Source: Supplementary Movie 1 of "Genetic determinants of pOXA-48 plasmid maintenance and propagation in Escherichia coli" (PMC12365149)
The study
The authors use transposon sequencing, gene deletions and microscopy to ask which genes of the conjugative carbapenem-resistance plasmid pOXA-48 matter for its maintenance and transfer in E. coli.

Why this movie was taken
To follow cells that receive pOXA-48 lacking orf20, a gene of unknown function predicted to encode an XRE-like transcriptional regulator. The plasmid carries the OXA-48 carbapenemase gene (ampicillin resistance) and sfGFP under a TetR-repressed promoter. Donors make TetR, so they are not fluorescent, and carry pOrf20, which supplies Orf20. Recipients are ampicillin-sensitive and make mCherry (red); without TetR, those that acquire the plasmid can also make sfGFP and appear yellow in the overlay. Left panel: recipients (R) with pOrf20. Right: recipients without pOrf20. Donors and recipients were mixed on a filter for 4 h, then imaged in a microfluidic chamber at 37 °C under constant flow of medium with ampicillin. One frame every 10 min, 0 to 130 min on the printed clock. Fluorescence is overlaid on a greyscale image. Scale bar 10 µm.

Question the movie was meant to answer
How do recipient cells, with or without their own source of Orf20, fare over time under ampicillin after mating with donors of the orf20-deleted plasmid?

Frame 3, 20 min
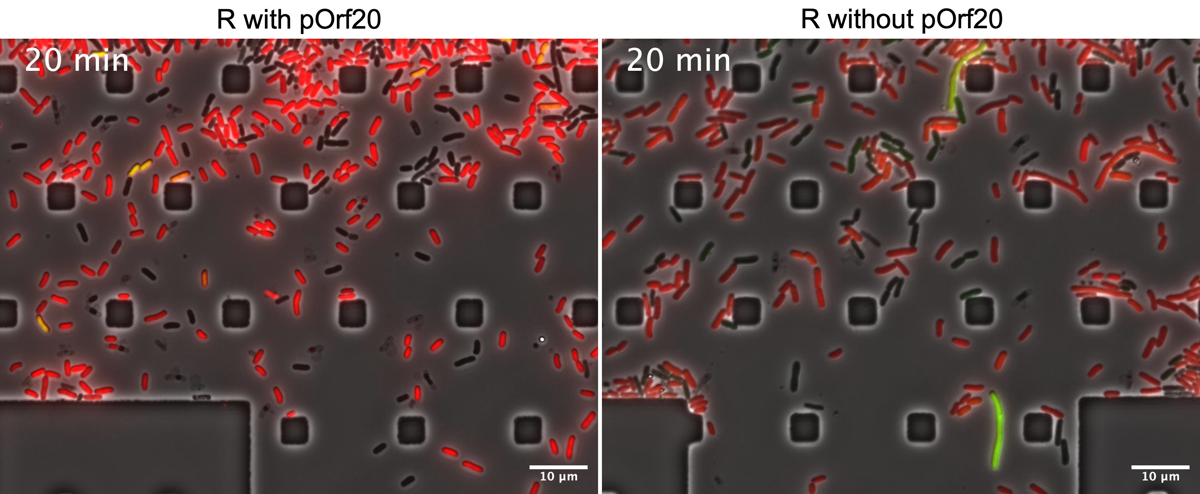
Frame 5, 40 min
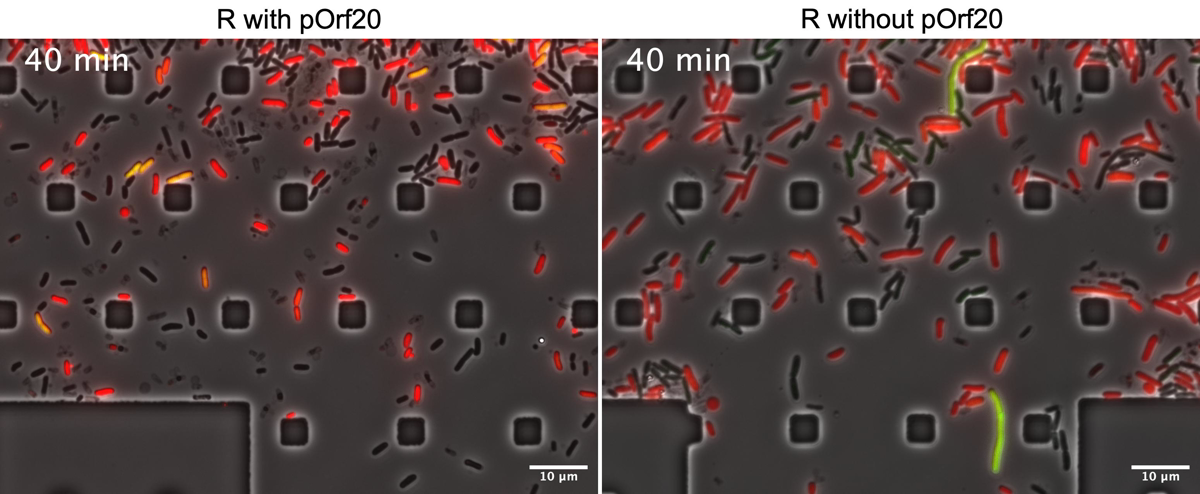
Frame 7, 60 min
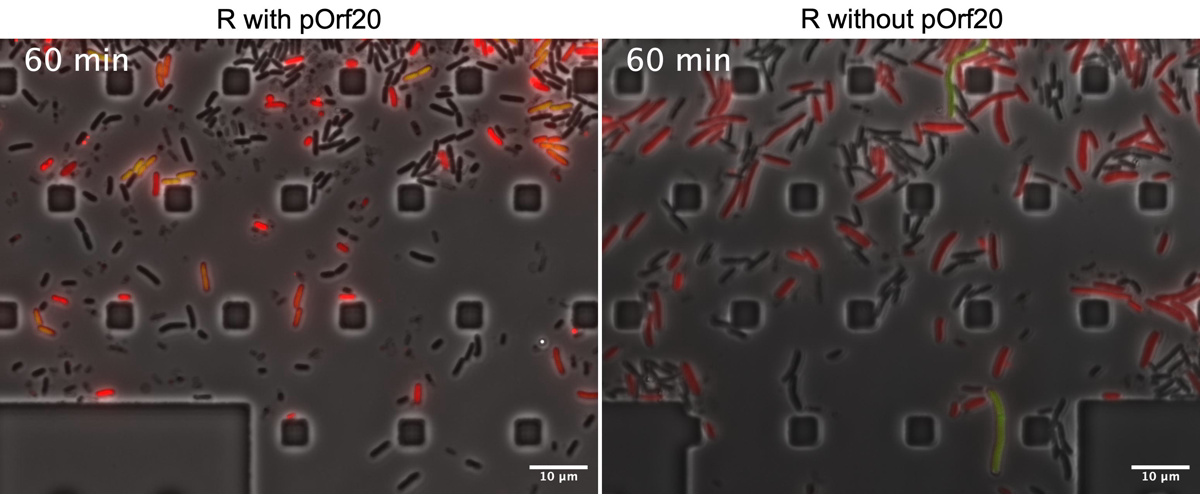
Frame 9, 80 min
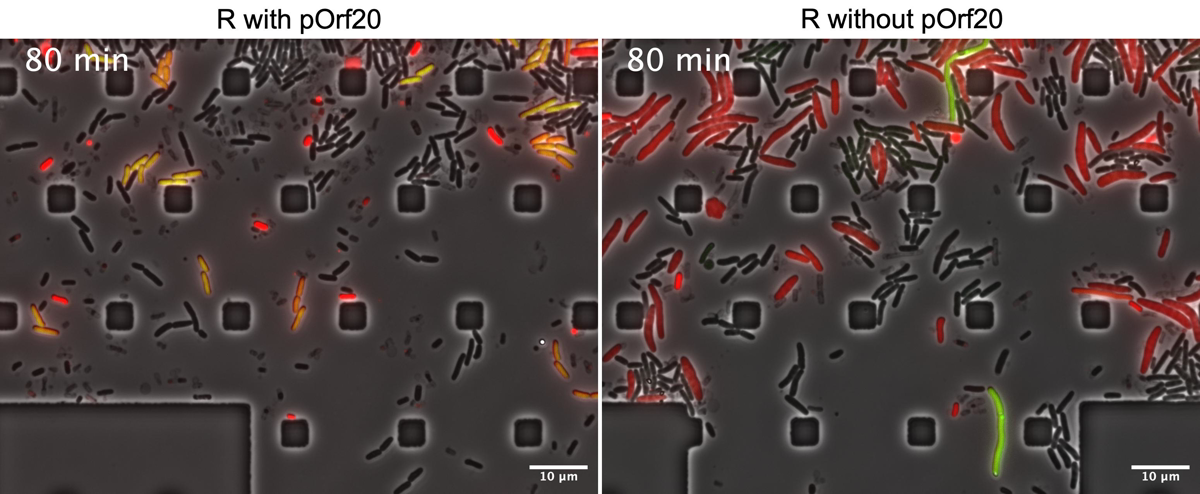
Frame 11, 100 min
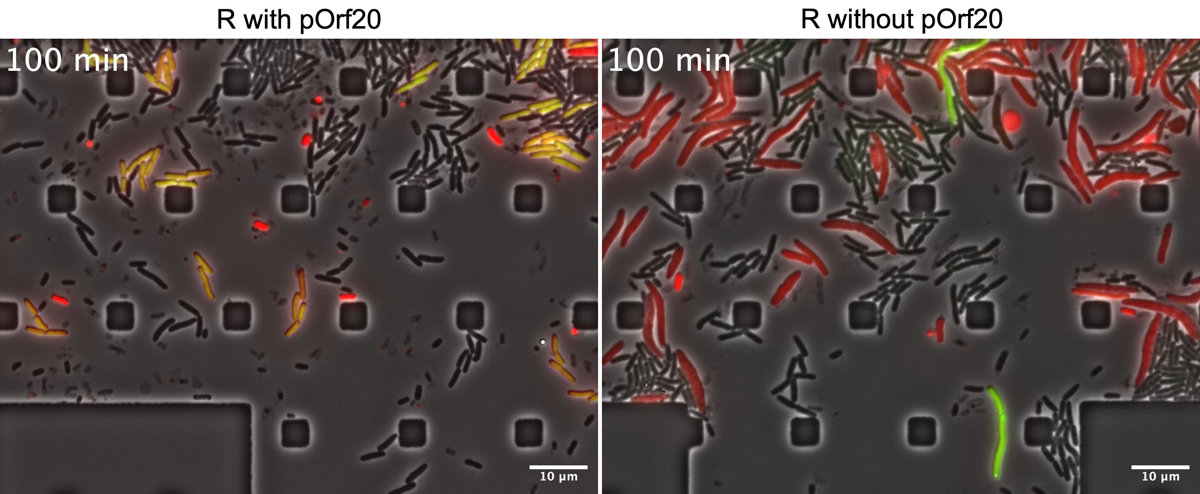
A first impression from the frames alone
SfGFP-poor recipients without pOrf20 filament and survive, while those with pOrf20 mostly lyse by about 60 min. Seen: with pOrf20, most mCherry-only cells become ghosts between 20 and 60 min. Without pOrf20, many lengthen and widen strongly without separating and stay mCherry-positive to 130 min, including isolated cells away from donors. Established: slow division-blocking β-lactam action, SOS or partial β-lactamase protection can all give filaments. Inference: some may be hidden or abortive transconjugants, where the plasmid entered and OXA-48 was made but sfGFP stayed low or the plasmid was then lost or blocked. Lower effective drug or a strain or vector effect of pOrf20 is an equally serious alternative. If abortive entry is right, counting only sfGFP-positive cells underestimates transfer.

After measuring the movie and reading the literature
Recipients lacking Orf20 filament instead of bursting promptly
After mating with bacteria carrying an orf20-deleted resistance plasmid, about half of the tracked recipients lacking Orf20 (87 of 172) stayed red beyond an hour of ampicillin, many as swollen filaments, against 25 of 179 supplied with Orf20; the authors already report these filaments and explain them as brief plasmid entry followed by loss, which the movie itself does not test.

What cannot be said comes first. Whether any filament ever held the plasmid is untested: there is no marker of plasmid DNA, no donor-free or transfer-deficient mating, no empty-vector recipient and no second movie. The one indirect test available, leftover green, did not support plasmid entry.

The observation is seen. After 60 min, 87 of 172 tracked recipients without pOrf20 were still red, against 25 of 179 with it; a stricter threshold gives 44% and 12%. Growth of neighbours into tracked footprints inflates the first figure by several per cent (37 of 518 random footprints, against 2 of 317), and among isolated cells the contrast is 13 of 25 against 4 of 24. Separable red rods start alike, but at 80 min have a median of 5.2 µm without pOrf20 (n=26) and 1.9 µm with it (n=12). Individual cells visibly swell and lengthen. Not every red survivor is a filament; some are compact and inert. Survival is temporary for many: 17-22% remain in place at 130 min, and red balls appear.

The explanation, brief plasmid entry with leftover OXA-48 delaying death, is the authors' own. Their text and movie description report the elongation, bulging and lysis, and the text infers rapid loss and temporary carbapenemase. The finding is therefore in the source paper; only the counts and timing are added.

The measurements are mixed. In favour, prompt lysers and filaments share one field, and wild-type transfer of about 40% in 150 min, though about 5% in 60 min on solid medium, makes widespread entry possible. Against, survivors were no greener at the start, with a slightly opposite trend, and only 3 of 87 became clearly green at 40-80 min. The weak initial green is matched by donor-like cells. Few recipients with pOrf20, which can keep the plasmid, are green early. Cells without pOrf20 also lose red about 10 min later overall, as a weaker drug or slower growth would produce.

I put abortive entry at about 50%, a drug or growth-state difference at 25%, an effect of pOrf20 at 12%, a retained but dark plasmid at 8% and donor cross-protection at 5%; the last shows no distance trend. These claims cover the two fields counted, not recipients in general. That green counts underestimate transfer remains possible and unshown.

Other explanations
1. Different effective drug exposure or growth state in the two chambers, filamenting plasmid-free cells. For: loss median 40 vs 30 min; red rises strongly in the first 20-30 min and starts lower without pOrf20; one field each. Against: many cells in that same field still lyse promptly. Untested. About 25%.
2. pOrf20 or its vector makes recipients lyse faster. For: no empty-vector recipient found in text or strain tables. Against: resistant cells with pOrf20 grow, which is weak because they are drug-protected. Untested. About 12%.
3. Plasmid is kept but sfGFP stays low, with division arrest or SOS. For: the few bright green cells without pOrf20 are long and do not divide. Against: those cells are bright, and only 3 of 87 red survivors are green. About 8%.
4. OXA-48 cross-protection by donors. Against: survival without pOrf20 is 35-44% within 10 px of a detected donor (n=34) and 40-50% beyond 50 px (n=58); with pOrf20 0 of 9 survive at 10-25 px but 1 of 3 within 10 px (donor detection incomplete). About 5%.

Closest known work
PMC12365149 (source, opened): nearest; same cells, same phenotype, same explanation. Left as new are only counts and timing from one field per condition, plus a green test that does not support the explanation. PMC9849209 (passages opened): real-time F-plasmid transfer and discussion of SOS suppression in transconjugants; no filaments after plasmid loss in the passages read. PMC7919528 (passages opened): slow growth of new transconjugants measured in populations; no plasmid-losing filaments in the passages read. Calvo-Villamañán et al. (not opened; searches in checks did not find it): known only through the source, for plasmid loss after orf20 silencing. Filamentation and bulging under β-lactams is established knowledge.

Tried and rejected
Residual sfGFP as a mark of former plasmid: red rods without pOrf20 have weak green at 0 min (median 2.9 units, n=58; 0.4 with pOrf20, n=86), but non-red donor-like rods in the same panel have as much (5.2, n=9), so it is probably scaling or background; it does not predict survival (MWU p 0.75; slightly negative). Overlay chroma is compressed, so faint sfGFP could be missed. Donor cross-protection: no distance trend without pOrf20. Footprint fill-in: real, several per cent, too small to make the difference. Drift and frame 7 defocus: do not explain it.

